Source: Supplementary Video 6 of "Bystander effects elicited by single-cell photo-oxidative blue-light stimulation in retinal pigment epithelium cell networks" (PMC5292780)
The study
The authors grow ARPE-19 cells (a human retinal pigment epithelium line) as mature monolayers, repeatedly stimulate one cell with a small 488 nm laser spot placed over its mitochondrial network, and use live dyes to follow reactive oxygen species, calcium and mitochondrial membrane potential in that cell and the rest of the monolayer.

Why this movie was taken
It is the gap-junction-blocker condition of the H2DCFDA experiment. Cells were pretreated with 18-beta-glycyrrhetinic acid (a blocker of connexin43 gap junctions, generally used at 100 µM and added 60 min before imaging). Green is H2DCFDA, used here to detect hydrogen peroxide; brighter means more oxidised dye. Single panel, spinning disk confocal, 60x lens. The asterisk marks the stimulated cell. Stimulation is 1 Hz, 20 ms flashes, 10% laser power. The recording period given for these experiments is 600 s; a small clock is at top right, hard to read. No scale bar is seen. Video number and treatment come from file order and text; the frames carry no treatment label.

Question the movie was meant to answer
With gap junctions blocked, does H2DCFDA fluorescence change after stimulating one cell, and if so when and where?

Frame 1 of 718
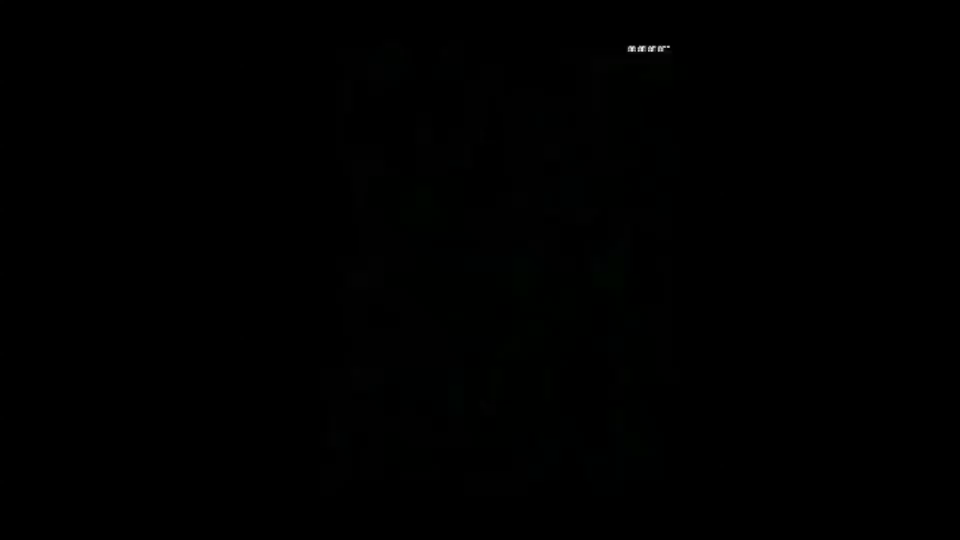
The RPE monolayer is near its oxidative baseline: the cells hold so little oxidised H2DCFDA that the frame is almost black, and only a few faint patches appear on strong brightening, where compression blocks hide cell borders and mitochondria. No asterisk is visible yet, so the target cell can't be identified.

ARPE-19 cells form a pavement-like epithelium, coupled by connexin43 channels that pass ions and small messengers between cytoplasms. Their mitochondria leak superoxide from the respiratory chain; dismutases convert it to hydrogen peroxide, which peroxiredoxins, glutathione peroxidases and catalase normally keep low. Esterases trap the dye inside each cell, where oxidation, helped by peroxidases or iron, makes it fluoresce. Because that step is essentially irreversible, the signal reports accumulated oxidation more than the momentary peroxide level, and it is not strictly specific to peroxide.

The 488 nm flashes will probably excite mitochondrial flavins and generate oxidants in one cell, though this light can also photo-oxidise the dye directly. With 18-beta-glycyrrhetinic acid closing the junctions, the test is whether neighbours still respond. A response confined to the target would suggest that spread needs the channels; a response in neighbours would point to residual coupling, an extracellular signal such as ATP or diffusing peroxide, or general imaging-driven oxidation.

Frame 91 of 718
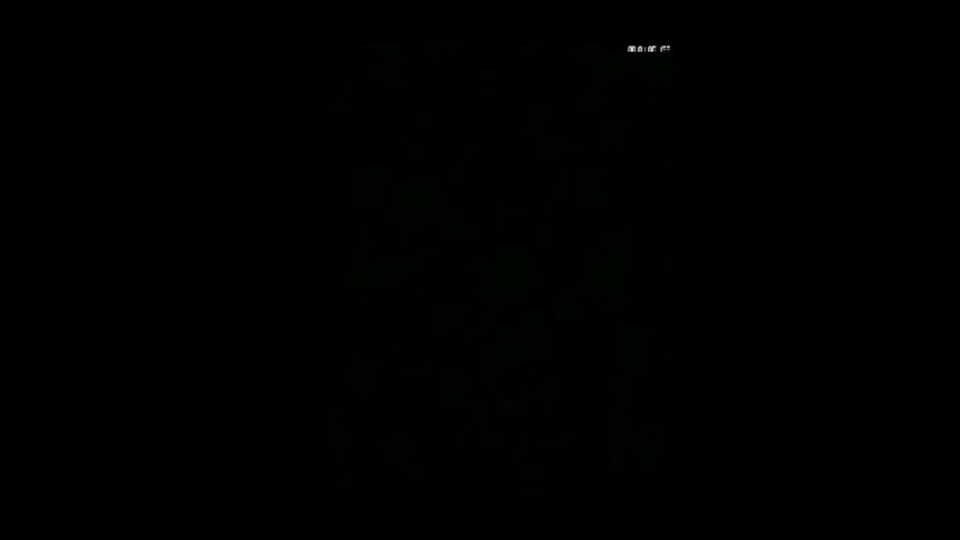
The monolayer has gained at most a trace of oxidised H2DCFDA over the first minute on the clock, and the cells remain almost dark as recorded. An asterisk marked the target for most of the interval and has just faded out; it sat beside a faint patch. That patch brightened slightly, but so did patches in cells well away from it, and an unstimulated cell to one side is about as bright. The blocked monolayer therefore shows neither a clear burst in the target nor a wave leaving it.

A faint rise shared by many cells would fit slow dye oxidation by basal peroxide or by the imaging light itself. However, most of it arrived in one step, then held steady, so video compression refreshing the dark areas could explain it. Nothing here shows whether the flashes have begun: this may be a baseline before stimulation, or peroxiredoxins and glutathione may still be containing oxidants made in the target. Whether gap-junction block confines the response remains untested.

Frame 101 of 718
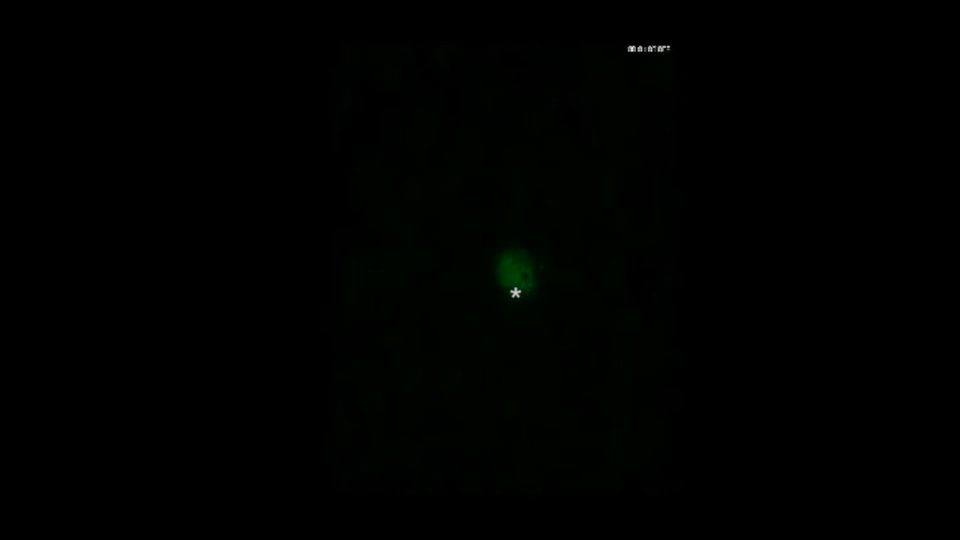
The target cell undergoes an abrupt oxidative burst, starting within about 2 s of the clock passing one minute. Oxidised H2DCFDA first appears as a small focus beside the asterisk, fills an oval area about one cell wide within a few frames, then keeps brightening to about ten times its earlier level. Laser-excited mitochondria are probably producing superoxide and peroxide faster than local peroxiredoxins and glutathione remove them, with oxidants and oxidised dye spreading through the cytoplasm. Direct photo-oxidation of the dye by the flashes could contribute.

A small dark hole now sits where the first focus appeared, probably the laser spot. Bleaching could cause it, but mobile dye should refill it quickly, so bound dye or local damage is also possible.

Neighbours show no comparable rise, only a faint, patchy haze that compression or scattered light could explain. Early confinement fits blocked junctions, but a delayed response remains possible. So sudden a start, just after one minute, suggests that the flashes began here and that the quiet minute before was baseline.

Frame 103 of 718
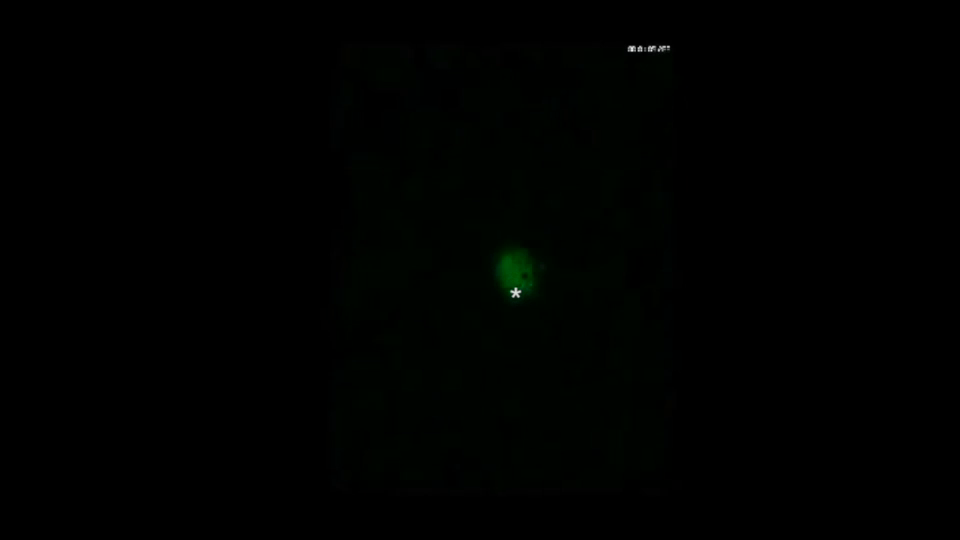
The target cell is still accumulating oxidised H2DCFDA fast: its signal rises by about a third over these two frames, roughly 1.5 s, across most of the oval rather than only at the probable laser spot. Oxidation is therefore still outpacing peroxide removal. The broad rise suggests that oxidants, oxidised dye or both are mixing through the cell, although continued photo-oxidation could add to it and a video refresh may have bunched the gain into one step.

The dark hole stays in place while its surroundings brighten. Freely diffusing dye should refill such a small spot between brief flashes, so its persistence favours local damage, a dye-excluding structure or immobilised dye over simple bleaching of mobile dye.

The bright area's outline barely changes and the neighbours stay dark, so nothing visible has crossed into them. That still fits blocked junctions, but it is too early to rule out a delayed response. Without a border marker, the oval could also be the nucleus and thick perinuclear region rather than the whole cell, so its edge need not be the junctional boundary.

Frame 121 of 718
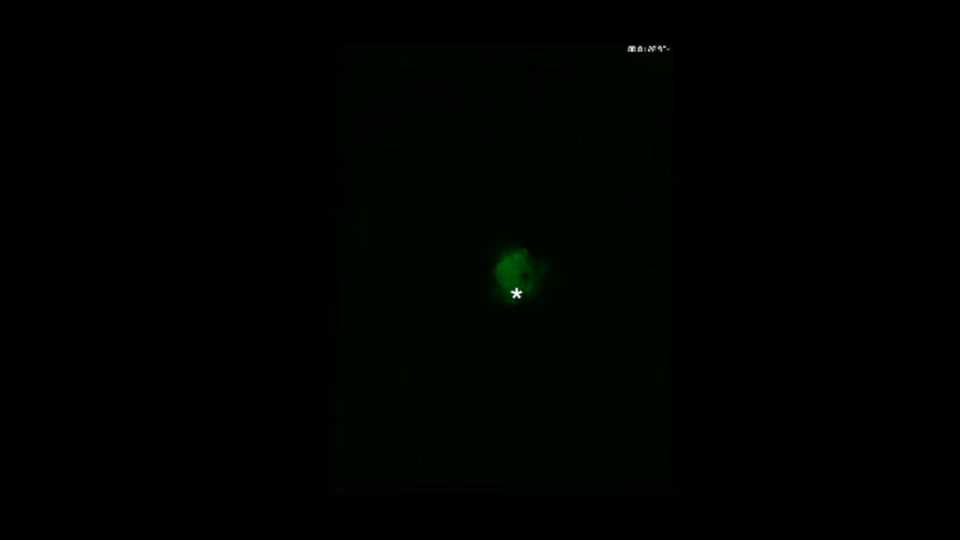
The target cell's oxidation peaks and begins to turn down. Oxidised H2DCFDA rises by about another fifth, reaches its maximum roughly 15 s after the burst began, holds for about 5 s, then drops by around a tenth in the last few seconds. Because this dye reports accumulated oxidation, a peak means that new oxidation has slowed enough to be overtaken by bleaching or dye leak. Peroxide scavenging may be catching up, or the reduced dye may be running low. The drop need not mean that oxidants are being cleared.

A dim fringe now shows around the bright oval, most clearly beside the hole and below the asterisk. It is probably thin peripheral cytoplasm around a thicker central region, which supports the earlier caution that the oval's edge is not the cell border. It sharpens in one step as the whole picture refreshes, so compression may have hidden it before, and it can't be read as dye crossing into a neighbour.

The hole persists, somewhat softer-edged. Cells farther out stay dark, so the response is still local, as blocked junctions would predict.

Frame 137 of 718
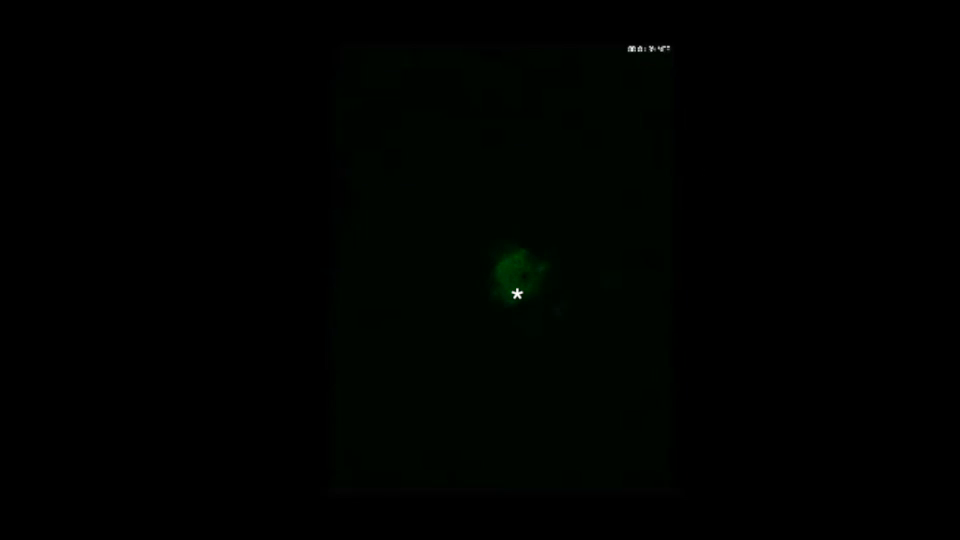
The target cell is now losing oxidised H2DCFDA signal: it dims steadily by about a third in this interval, so the drop noted before was the start of a real decline. Because oxidation of this dye is essentially irreversible, the fall does not show that peroxide is being cleared. Bleaching or export of the oxidised dye, or leak through a laser-damaged membrane, is probably outpacing new oxidation.

The peripheral fringe fades less, and a small projection on the side near the hole becomes slightly clearer, so the cell looks more even. Dye may be moving from the centre into thin cytoplasm, or the periphery may still be oxidising. The hole persists.

Very faint patches emerge from about 30 s after the burst began, one in a cell close to the target and, later, one farther off. They are near the compression limit, but the nearer one strengthens step by step while the background stays flat, so it is probably the first weak oxidation in a neighbour. The patches form no continuous front from the target. Confinement is therefore already doubtful.

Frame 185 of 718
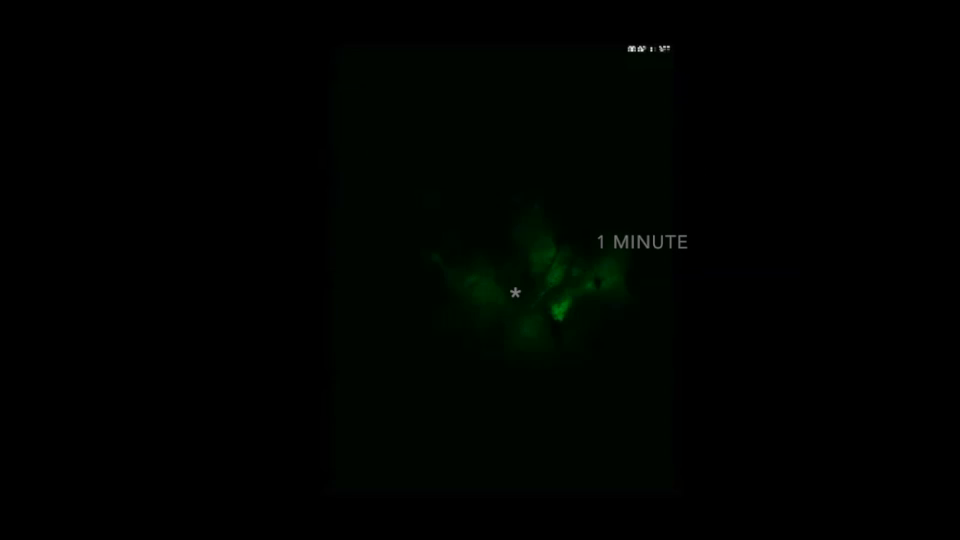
Oxidation now extends into the surrounding cells while the stimulated cell goes dark, so confinement has failed. The target's oxidised H2DCFDA fades progressively to near background. Bleaching could contribute, but so complete a loss also suggests leak through a damaged membrane. Neighbours on several sides brighten with an accelerating rise, some not obviously touching the target. The small cell that showed one of the last interval's faint patches becomes brightest, its signal doubling roughly every 10 s. By the clock it is now a little over a minute since the burst, and that first neighbour began at about half that time.

Residual coupling could pass oxidants, calcium or oxidised dye, but the uneven response, with dark gaps between some bright cells, doesn't look like simple dye dilution. Peroxide or ATP released by a failing target, driving oxidation in neighbours, is a plausible route around blocked junctions. This movie cannot separate these routes.

The projection I assigned to the target was probably an early-responding neighbour. An unstimulated cell also shows a dark hole, so such holes need not mark laser damage.

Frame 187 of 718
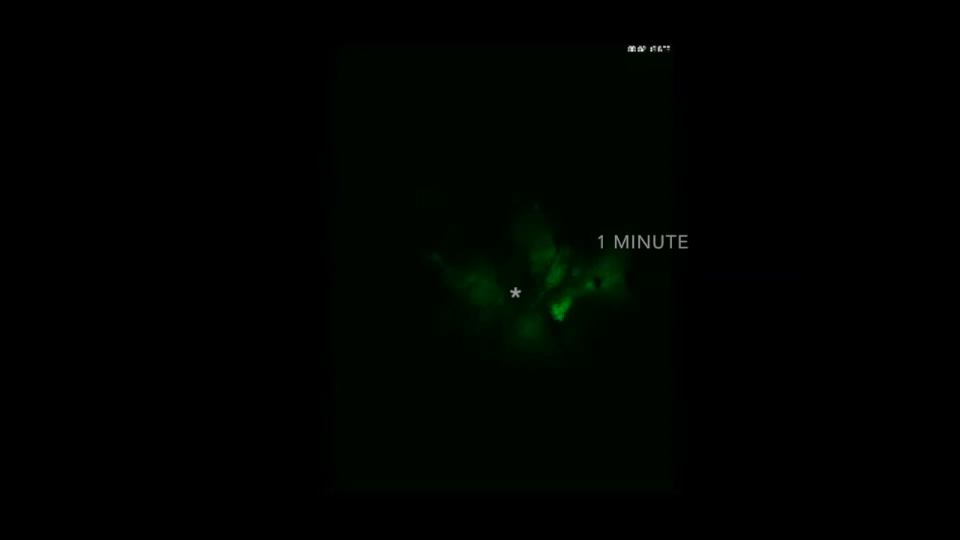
The neighbouring cells are still accumulating oxidised H2DCFDA, while the stimulated cell stays near background. Over these two frames the small bright cell, the elongated cell beside it and the cell with the dark hole each gain about 15%, and the dimmer cells across and below the target gain a similar fraction of their lower signal; the cell above gains less. A video refresh probably bunches this rise into one step, but the direction continues the earlier rise.

The cells brighten in place, with no new front moving outward from the target. Peroxide production inside each responding cell, perhaps by its own mitochondria or an NADPH oxidase, would fit this better than a bolus of target dye spreading outward, but the frames cannot identify the source. The difference in level between cells may reflect differences in antioxidant capacity, dye loading or cell thickness. The target's failure to brighten again suggests it has lost its usable dye, so its darkness says little about its current peroxide level.

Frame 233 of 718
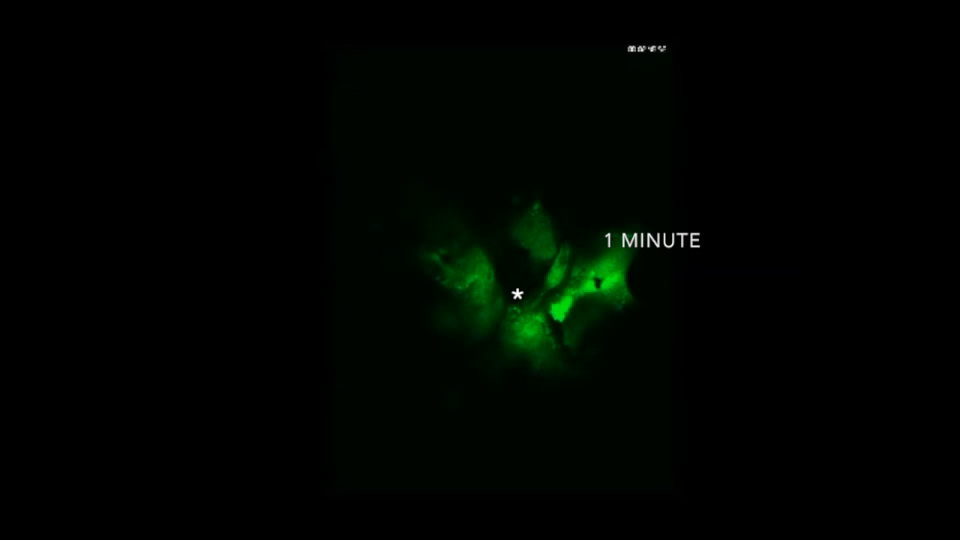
Oxidation is building strongly in a cluster of cells around the stimulated one, which stays dark. Oxidised H2DCFDA keeps rising after the target has lost its visible signal, so passage of the target's oxidised dye can't readily explain this. The neighbours are probably oxidising their own dye, with peroxide production outpacing peroxiredoxins and glutathione.

The small bright cell and the cell with the hole lead. The cell just below the asterisk lags, then climbs steeply, while the cell across the target rises more gradually and the one above it stays dimmer. Distant cells remain nearly dark under the same imaging light, which argues against general photo-oxidation, though oxidised dye can itself photosensitise and amplify the response where it has begun. A short-range signal from the target would fit, either extracellular or through incompletely blocked junctions.

Bright puncta emerge in several responders, notably along the margin facing the target. They could be mitochondria, lysosomes or dye-collecting vesicles; no marker distinguishes them.

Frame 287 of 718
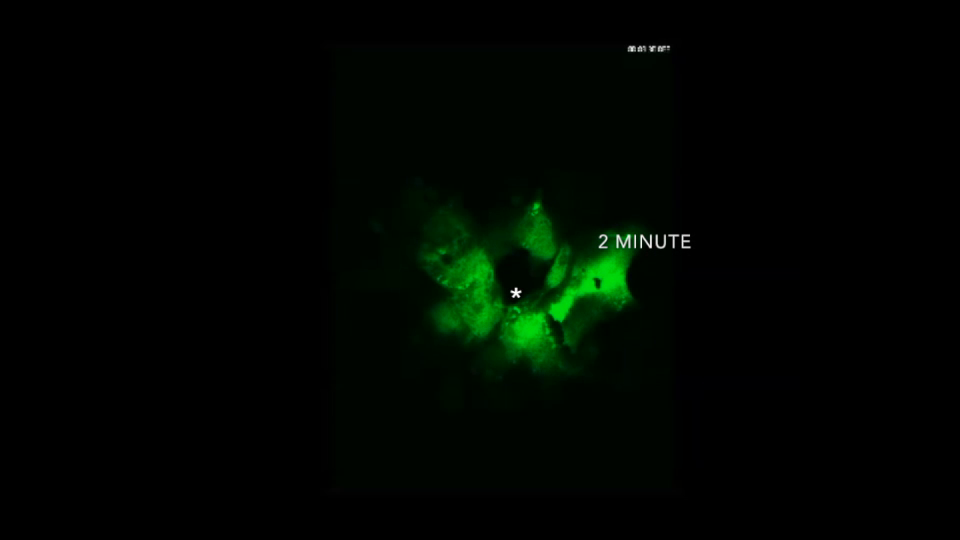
The oxidative response keeps strengthening around the stimulated cell and now involves more of the monolayer. The cells across the target catch up, oxidising their dye steadily, the cell above nearly doubles its signal, and a dimmer patch beyond those across the target brightens late, probably a second-row cell. Earlier leaders rise less, but near-saturated display could hide further gain; the elongated cell has almost plateaued. This staggered recruitment fits a signal spreading outward, or cells exhausting their antioxidant defences at different times, and continues two and a half minutes after the burst by the clock.

The target stays dark, now a sharp oval against its brighter surroundings. Oxidised dye is small enough to cross open gap junctions, so its failure to refill the target fits effective block or a target that has sealed itself off, although a leaky target would also lose any dye it received. Extracellular peroxide or ATP therefore remains plausible, but unproven.

The "small bright cell" runs continuously into the cell with the hole, so the two may be one cell.

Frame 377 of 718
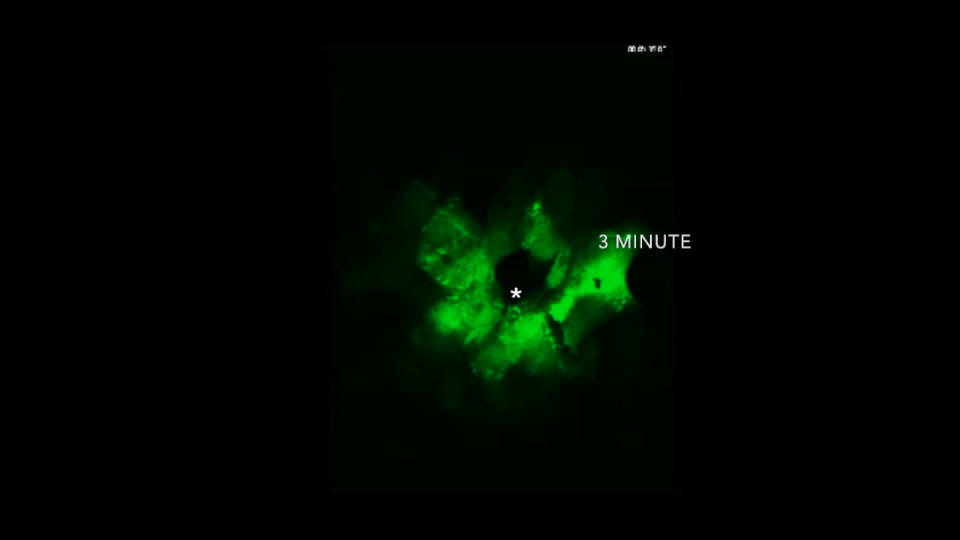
Oxidation is moving outward through the monolayer. The outer cells across the target gain oxidised H2DCFDA steadily, and so does an area beyond the cell below the asterisk. Meanwhile, the cell above the target and the elongated cell dim slightly. The cell with the hole is still too near saturation to judge. Peroxide production is probably outpacing scavenging later in the outer cells, while bleaching or dye loss begins to exceed new oxidation in some inner ones.

Recruitment of roughly one further cell row in about a minute is much slower than calcium waves in other epithelia. A faster calcium or ATP signal could still have come first, with dye oxidation building up slowly behind it. Cell-to-cell relay of peroxide production would also fit.

Puncta stand out more in the outer cells, perhaps as dye collects in vesicles or mitochondria. Very faint patches farther out may be the next recruits, but lie near the compression limit. The target stays dark, so oxidised dye is still not visibly refilling it.

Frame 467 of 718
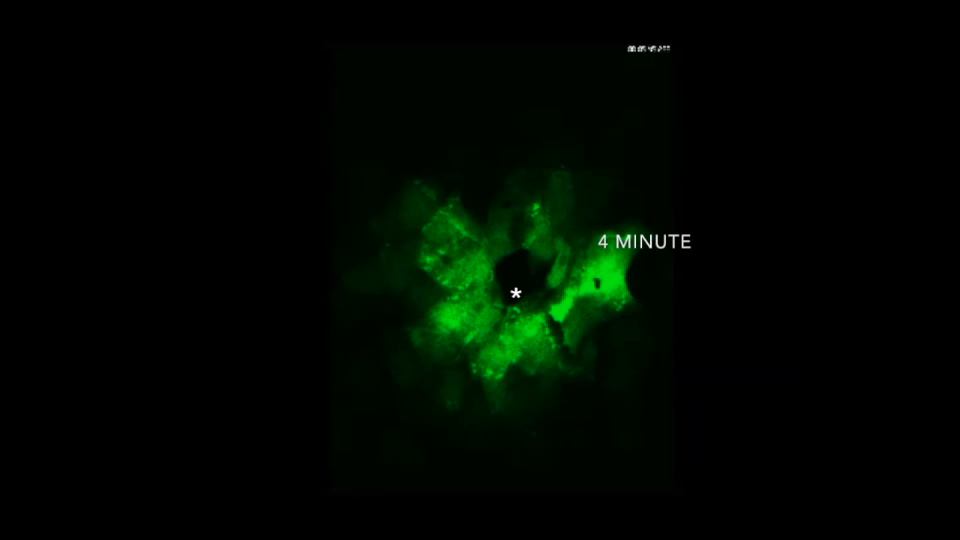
The oxidative response is still creeping outward, but it is weakening in some of the first cells to respond. Dim cells beyond the inner ring, above, across and below the target, gain oxidised H2DCFDA, several of them by half or more of a low starting level. So large and steady a gain makes the faint patches noted last time real recruits. In the cell below the asterisk, the outer part brightens strongly while the part nearest the target fades slightly.

The cell above the target loses about a fifth of its diffuse signal, and about a third on one side, where a dark oval is emerging, while its puncta dim rather less. Uniform bleaching should dim both equally, so some cytosolic dye is probably being exported or leaking out while trapped or bound dye stays; the oval could also be a dye-excluding nucleus. It may be following the target's course more slowly, but membrane failure isn't shown.

The cell with the hole barely changes under a near-saturated display. The target stays dark nearly five minutes after the burst by the clock. Continued recruitment around it still favours oxidation within each responding cell, with the trigger's route unresolved.

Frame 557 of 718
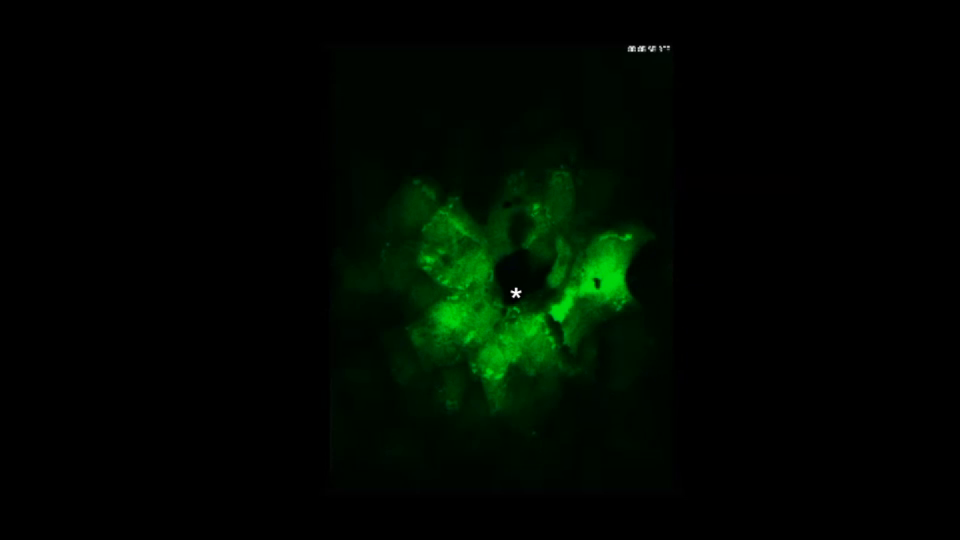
The oxidative response continues to recruit the outer monolayer while most of the first responders level off or fade. Second-row cells above the target, the outer cell across from it and those below gain oxidised H2DCFDA, many by 30 to 60%, until their outlines show clearly, which firms up the faint recruits noted last time. The rise is slow and without a sharp front, as expected if each cell is gradually oxidising its own dye.

The first-row cell above the target loses another fifth of its diffuse signal, and the dark oval beside it is now distinct. The cell below the asterisk and the elongated cell also dim, by about a tenth. The cell with the hole holds its level and its bright area, so dye loss or bleaching probably matches new oxidation there, unless saturation hides a change. The bright strand at its far margin was partly hidden by the caption, so it is not a new response. The area just beyond stays dark, with a sharp boundary. Direct contact with a strongly oxidised neighbour is therefore not enough to raise its signal, if it is a cell; it may be better defended, poorly loaded or already depleted of dye.

The target stays dark, so its neighbours' dye still isn't visibly refilling it.

